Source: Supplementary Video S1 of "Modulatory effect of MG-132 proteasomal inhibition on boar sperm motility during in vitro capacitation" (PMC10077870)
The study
The authors incubate washed sperm from fresh ejaculates of fertile Duroc boars in a capacitating medium for up to 3 h at 38 °C with 5% CO2, with or without MG-132 (10 to 100 µM, dissolved in DMSO). They measure motility by computer-assisted sperm analysis (CASA), as well as viability, protein tyrosine phosphorylation and ubiquitination.

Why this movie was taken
It shows sperm after 2 h in capacitating medium with 100 µM MG-132, the highest dose. A companion movie, S2, shows sperm after the inhibitor was removed and a 15-minute equilibration in medium without it. Single panel, no fluorescent marker; the methods describe negative phase contrast, with a 5 µl sample in a Leja counting chamber at 38 °C. The CASA camera is listed as 50 frames per second, but the movie's playback speed is not stated. No clock or scale bar is visible in the frames supplied.

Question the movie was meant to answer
How do the sperm move, if at all, after 2 h with this dose of inhibitor?

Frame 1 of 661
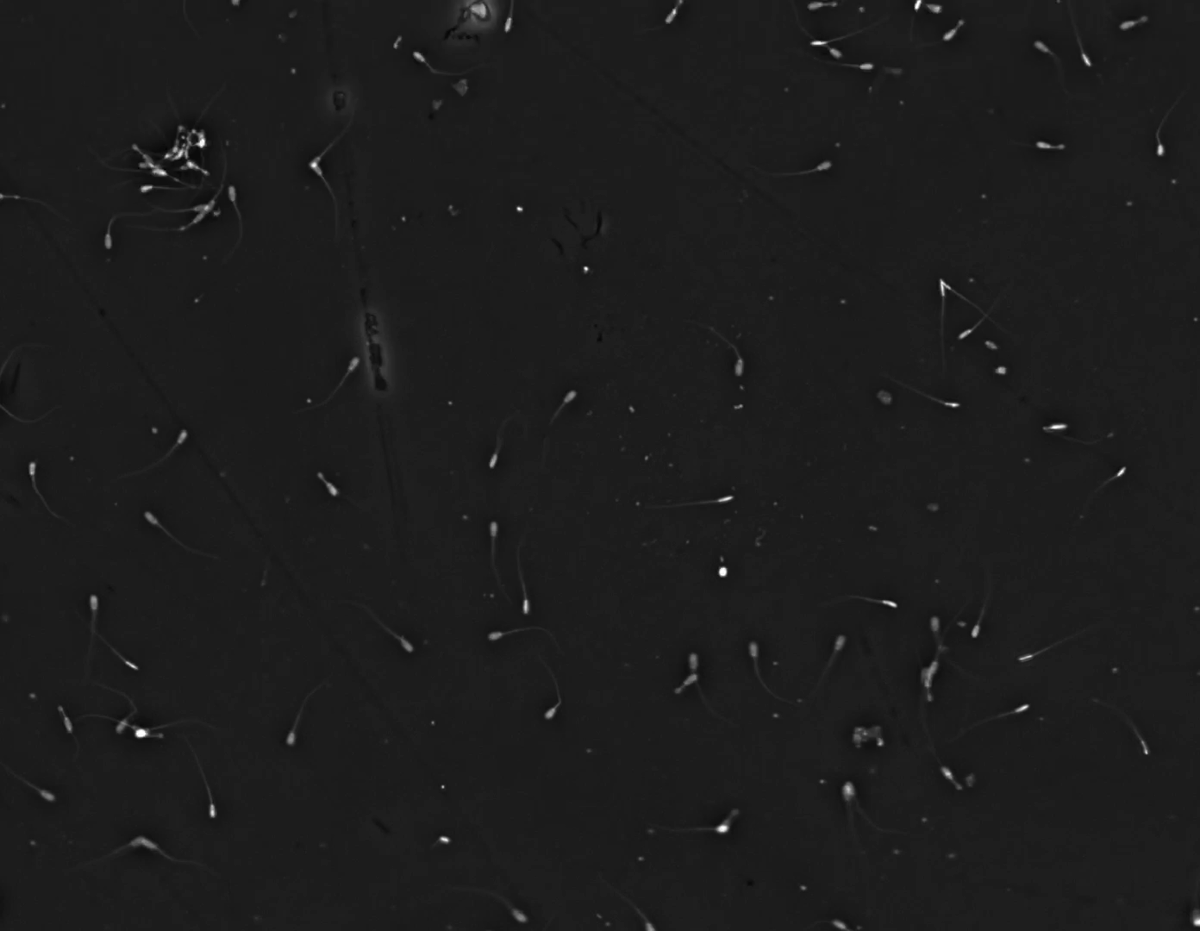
These are boar sperm, each a flattened head carrying the nucleus and acrosome, a midpiece packed with mitochondria, and a long flagellum. Dynein motors, fuelled by ATP, slide the flagellum's microtubules to make it bend. In capacitation generally, bicarbonate raises cAMP and activates PKA, calcium rises, and tyrosine phosphorylation and the flagellar beat change as the cell becomes able to fertilise. Sperm make almost no new protein, so they depend on modifying or degrading what they have. The proteasome, which degrades ubiquitin-tagged proteins, is one candidate regulator. MG-132 blocks it reversibly, but at 100 µM may also hit calpains and cathepsins, so any motility effect need not come from the proteasome alone.

After 2 h in the drug, most sperm still look whole and lie singly, heads pointing in many directions, with no widespread head-to-head agglutination; one cluster is tangled around debris. Many flagella are straight or gently curved and visible along much of their length, while a few cells are sharply bent or folded. Clear tails would fit slow or absent beating, but a short exposure could also freeze a beating tail. One frame therefore cannot separate quiescent from swimming sperm, or living from dead; later frames must show whether heads advance or tails bend.

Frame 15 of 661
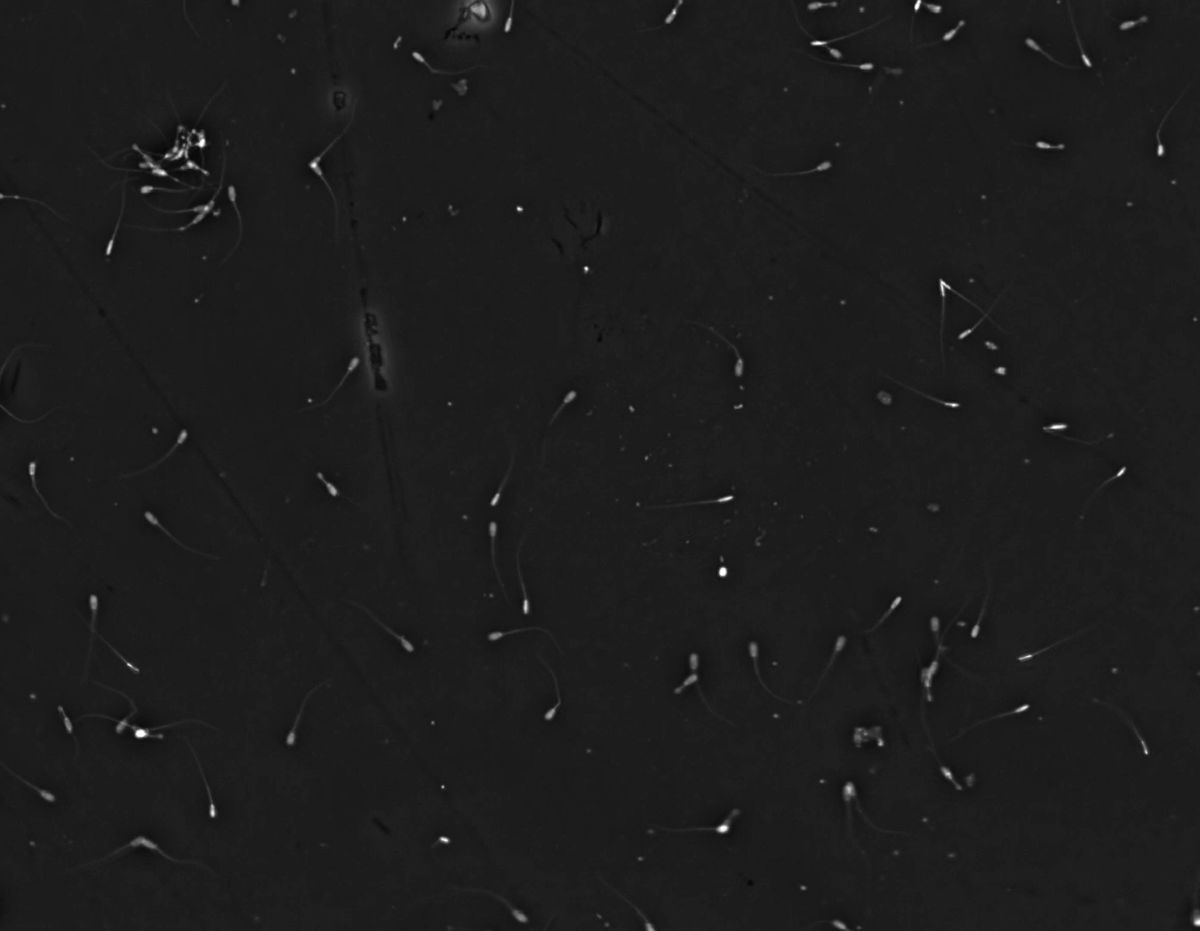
Over these 14 frames the sperm split into a still majority and a few cells whose flagella are working. Most keep the same head position and nearly the same tail shape, so their clear tails reflect quiescence rather than a beat frozen by the exposure. Cells merely stuck by the head should still bend their tails, so the axonemes probably are not cycling. Low ATP, altered signalling or death could explain that, and without an untreated sample it cannot be pinned on MG-132.

One sperm near the centre swims head-first about two head lengths, its tail straightening from a bend. Its head alternates between narrow and bright and broad and dim, as a flattened head would when rolling about its long axis. Another turns sharply almost in place as its tail sweeps to the other side, and one beside the debris cluster straightens its curved tail while barely advancing; both may be partly tethered. At least these cells can still power dynein, so inhibition is not uniform.

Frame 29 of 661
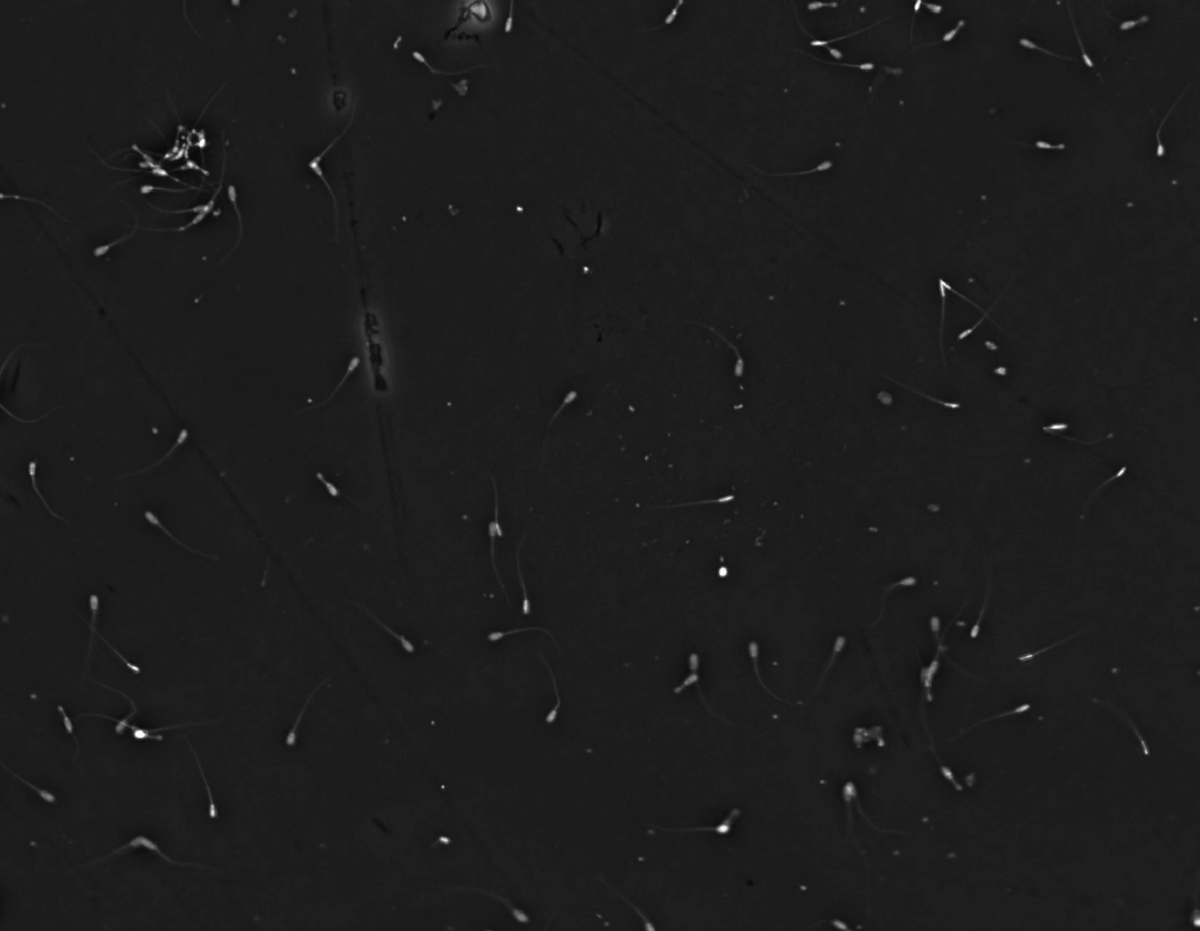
The same small active group keeps beating while the majority stays still, now for about 28 frames. Some quiet cells could still be resting between bouts longer than that. The central swimmer rolls and advances about two head lengths, reaching a motionless sperm's head by about frame 24. Their heads then overlap, and the still cell neither moves nor bends. Contact or sticking may be slowing the swimmer; crossing at different depths is also possible.

The sperm beside the debris cluster bends its straightened tail again and swings its head round without leaving, which supports a tethered cell with working dynein. Another, lower in the field, advances one to two head lengths and veers as its tail curves, its head turning from edge-on to flat. Its bends are large but not slow: the tail goes from straight to bent within a frame or two, with probably about three frames to a beat cycle. Without a known frame rate I cannot give a beat frequency or call this hyperactivation.

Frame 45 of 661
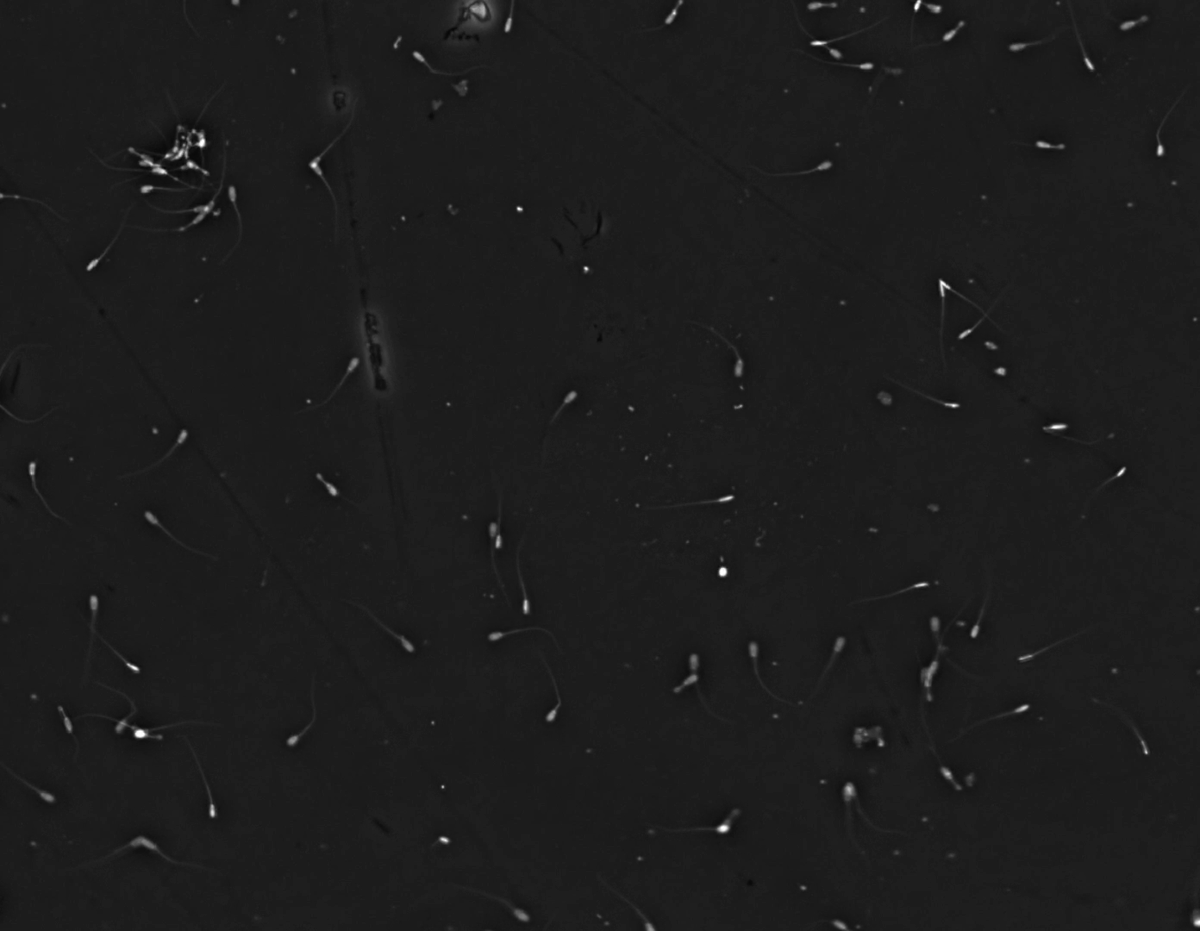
One flagellum stops and another starts in this interval, while most still hold their shape. The veering swimmer lower in the field gains less than a head length, then its beat ceases abruptly at about frame 34. From there to frame 45 its nearly straight tail and edge-on head do not change. No neighbour blocks it, so its dynein cycle has probably switched off or paused. At lower left, a sperm that had kept one gentle arc suddenly bends near the head at frames 37 to 39 and holds that bend, its head almost fixed. Some quiescent cells are therefore pausing, not dead.

The central swimmer slips alongside the motionless sperm's head and ends just beyond it by about frame 37. Its tail bends weaken to a nearly straight, barely changing line, so a fading beat as well as contact may explain its stop. The still cell does not respond. The sperm beside the debris cluster advances about one head length, its head alternating between broad and narrow as if rolling, which weakens my reading of it as firmly tethered, although its tail could still drag on the cluster. One near the upper edge keeps bending and swings its tail to the opposite side without travelling.

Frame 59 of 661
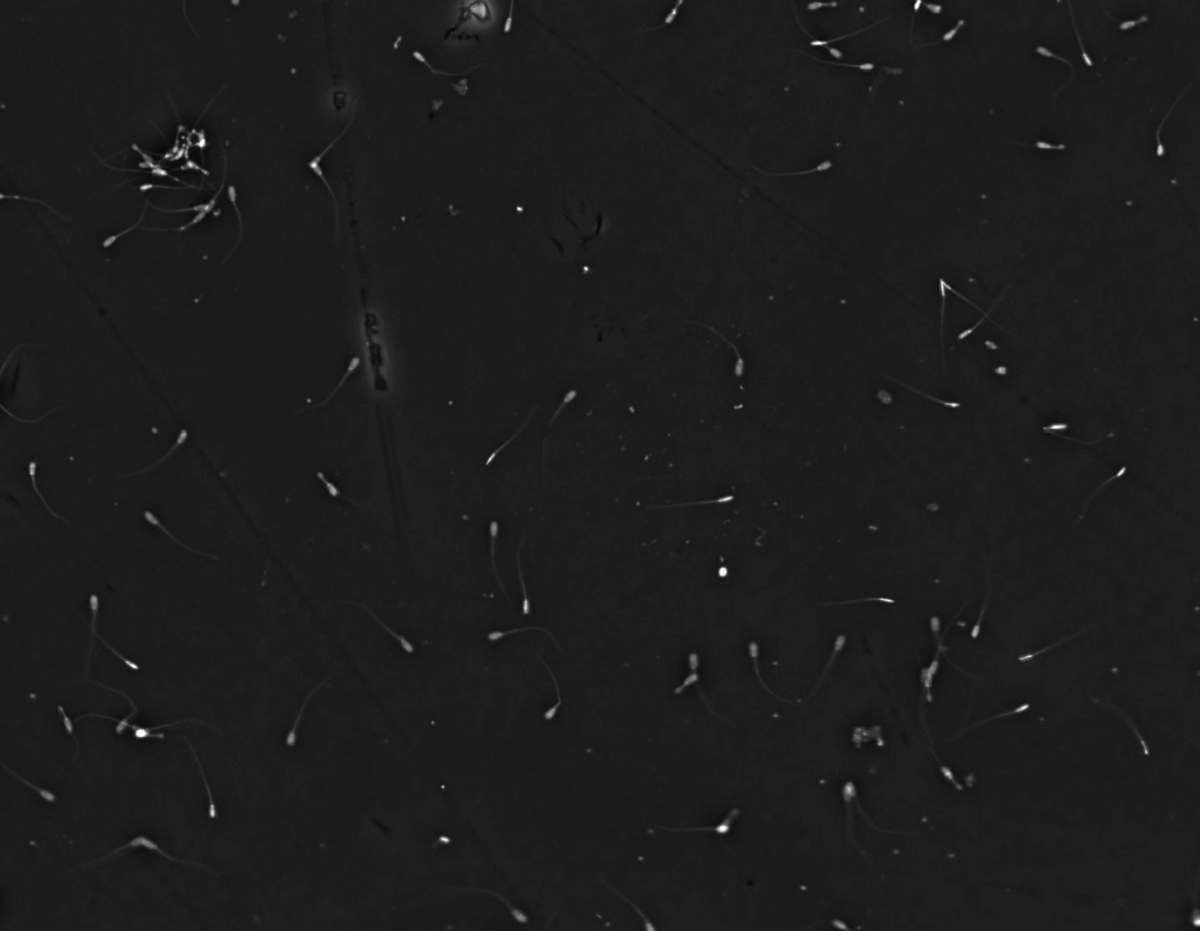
Through about frame 52 the beating and resting cells keep trading activity. The central swimmer, almost unbending until about frame 46, beats again and pivots beside the still head. The sperm beside the debris cluster turns its head edge-on. The lower-left cell releases its held bend by about frame 50, then bends a second time. The lower veering cell stays completely arrested with a nearly straight tail. The central swimmer's renewed beat shows that a flagellum here can pause and restart.

Between frames 53 and 55, all the active cells jump back together. The central swimmer lies between five and six head lengths tailward, the cluster sperm is closer to the debris, the lower veering cell has lost its gain, and the lower-left tail has returned to its gentle arc. Unconnected flagella would not reverse at once while neighbours stay put, and drift would carry the quiescent cells too. These places fit the start of the tracks already described, so the recording has probably looped, and this is not backward swimming.

By frame 59 the swimmer is edging head-first again. If the clip does repeat, only 50-odd frames are independent, little over one second at the camera's listed rate. The still majority may therefore be quiescent only over that window, and later repeats cannot show recovery or decline.

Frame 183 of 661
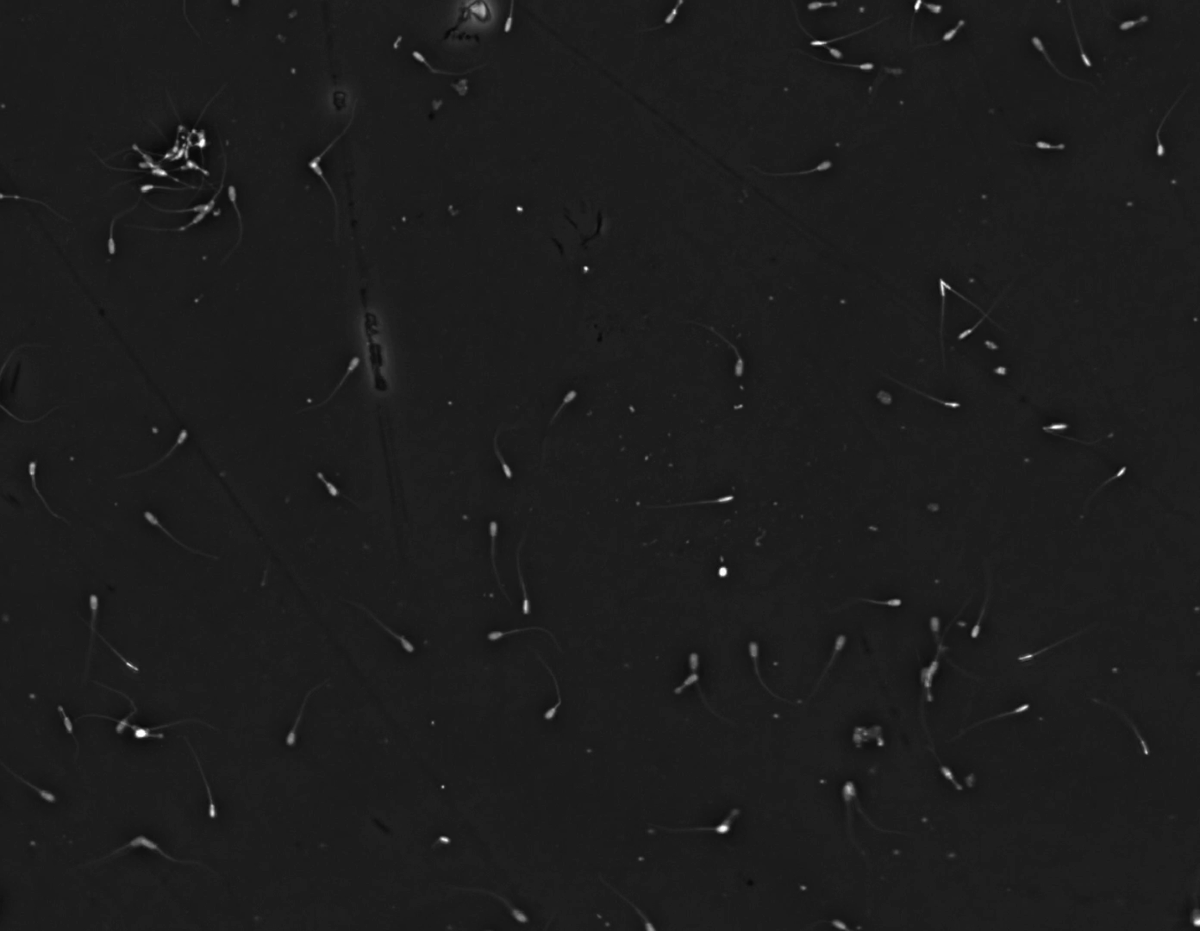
The sperm show no new behaviour: the same few beating cells retrace the same strokes while the quiescent majority holds its places and tail shapes. Frame 183 reproduces frame 125, even in tail bends and head tilt, and frame 176 nearly reproduces frame 59. Independent flagella would not re-synchronise that exactly, so this strongly supports a loop of a little over 58 frames, with the swimmers reset again between frames 169 and 171. The unchanged sperm are therefore not evidence of stable motility over a longer time.

Within the repeat, the central swimmer's head goes from flat to edge-on to flat as it reaches the still cell. That fits rolling, which needs an out-of-plane component in the flagellar beat and generally helps average out a lopsided stroke. Incomplete rolls, which in mouse sperm give a similar optical signal each beat (PMC4354980), are also possible. The lower swimmer swings sharply aside, then back, and gains a little over two head lengths. Part of its effort goes into turning the cell, but it also stops beating for about the last third of the repeat.

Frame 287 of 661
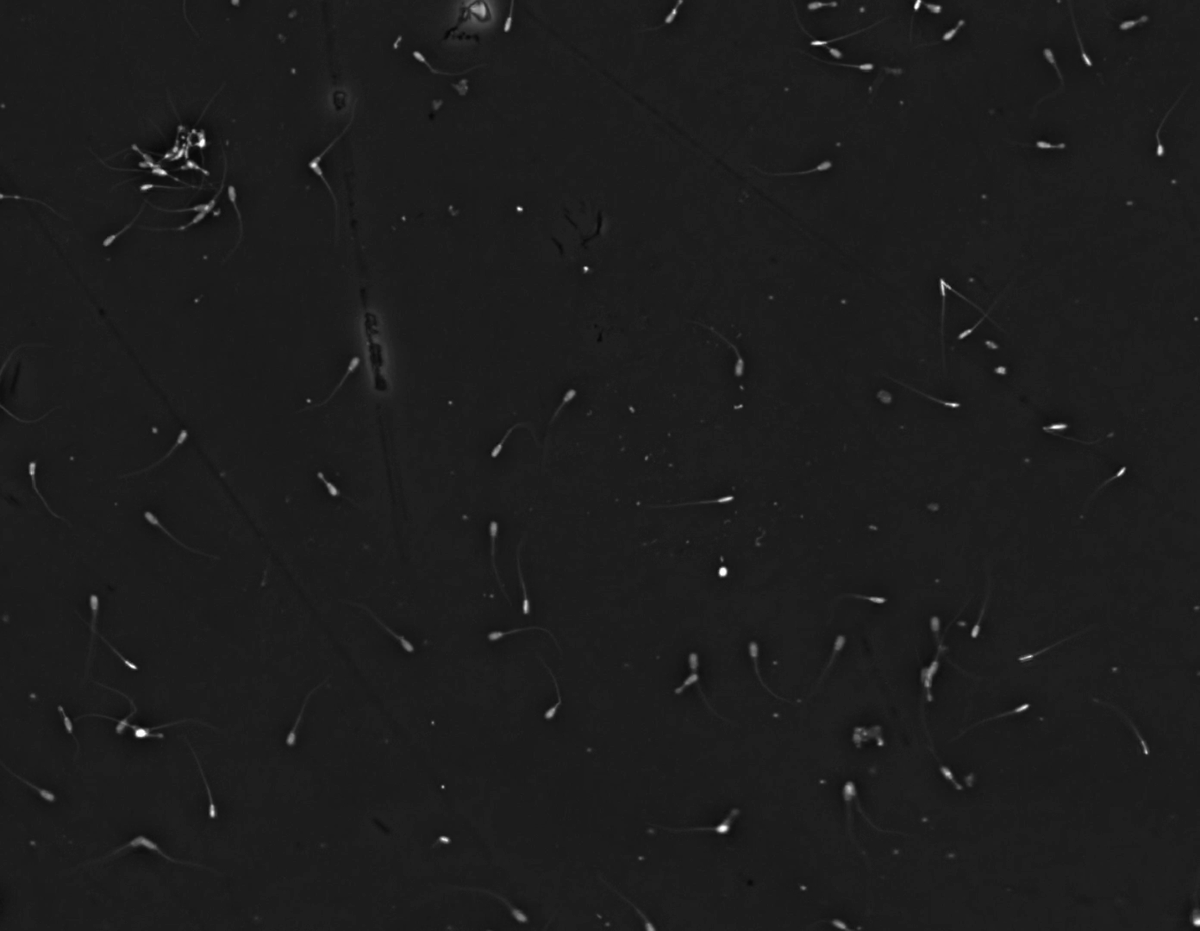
The sperm show the same split between quiescent and active cells. Frame 287 reproduces frame 229 down to tail bends, again 58 frames apart, so its differences from frame 183 are a different point in the repeat, not recovery or decline.

Within one repeat, the central swimmer covers about four head lengths by frame 258, its head swinging from side to side, but only one to two more by frame 280, once beside the still head. Its tail still bends as it slides past, then from about frame 271 to 280 it is nearly straight and the head keeps one orientation before the beat returns. The stop therefore combines possible contact or drag with a real pause or strong damping of the beat. The film does not show whether touching the neighbour causes that pause.

If each frame is one camera image taken at 50 per second and a boar sperm head is about 9 µm, this cell first makes roughly 60 to 70 µm/s, a moderate speed. Drug exposure therefore leaves at least one axoneme propulsive while most are quiescent. Cells may differ in ATP supply, signalling or viability, but the film cannot say which.

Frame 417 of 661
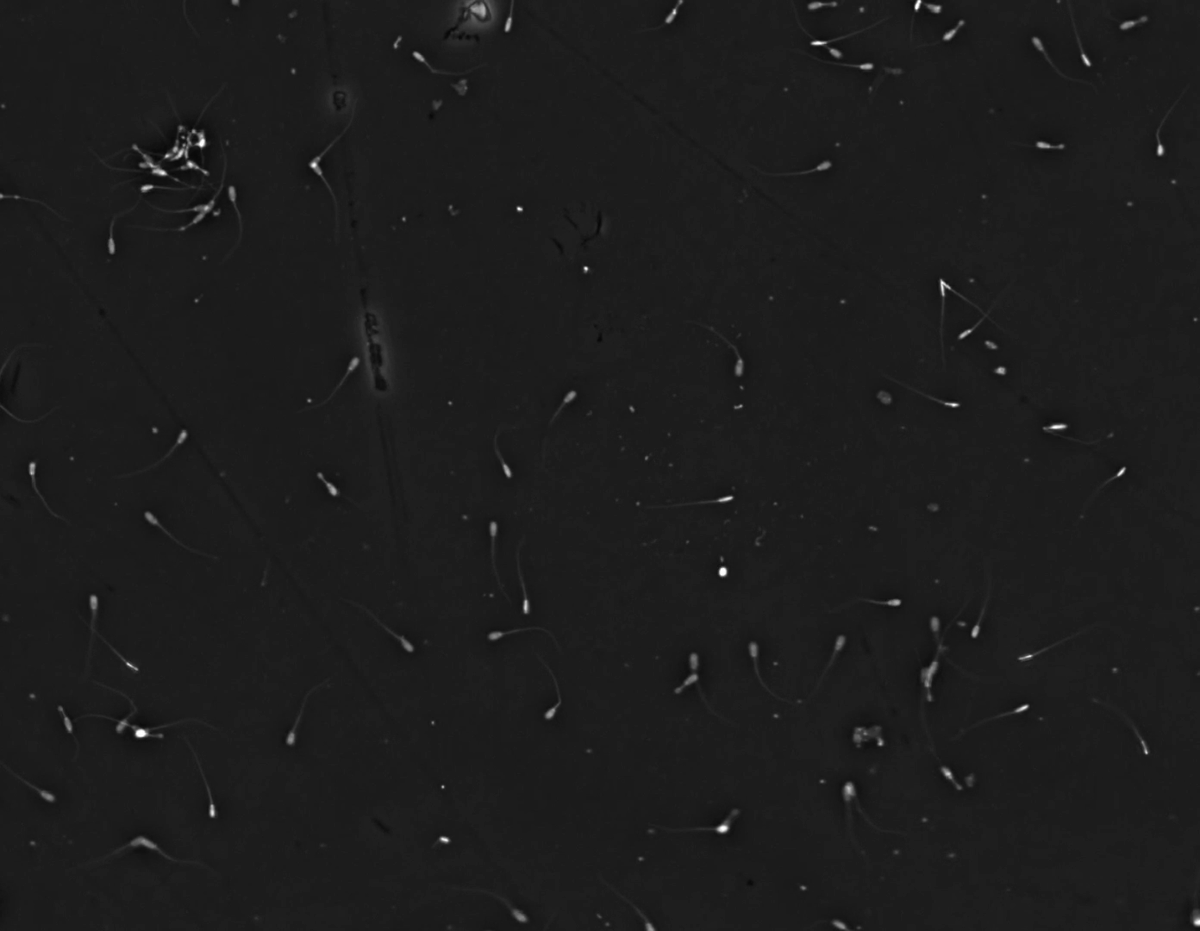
The sperm population has not visibly changed: frame 417 reproduces frame 359 in head tilts and tail bends, so the loop continues and its differences from frame 287 are only a later point in the same 58-frame excerpt. Roughly five of some sixty visible sperm clearly beat, and the rest keep their posture. That is low but not abolished motility at this dose; without an untreated sample, neither a loss nor its cause is shown.

The lower swimmer's effort is uneven. A sharp tail bend swings its head aside by frame 366, its flagellum straightens along the new heading by 373, and a second bend brings the head back by 381. From about frame 385 to 403 the cell does not advance, edge-on with a nearly straight tail that stays the same from each image to the next. A regular beat caught at matching phases would not look like that, so this flagellum has stopped. Its dynein cycle is probably paused, although the clip ends before any restart. The still cells could therefore include some resting between bouts.

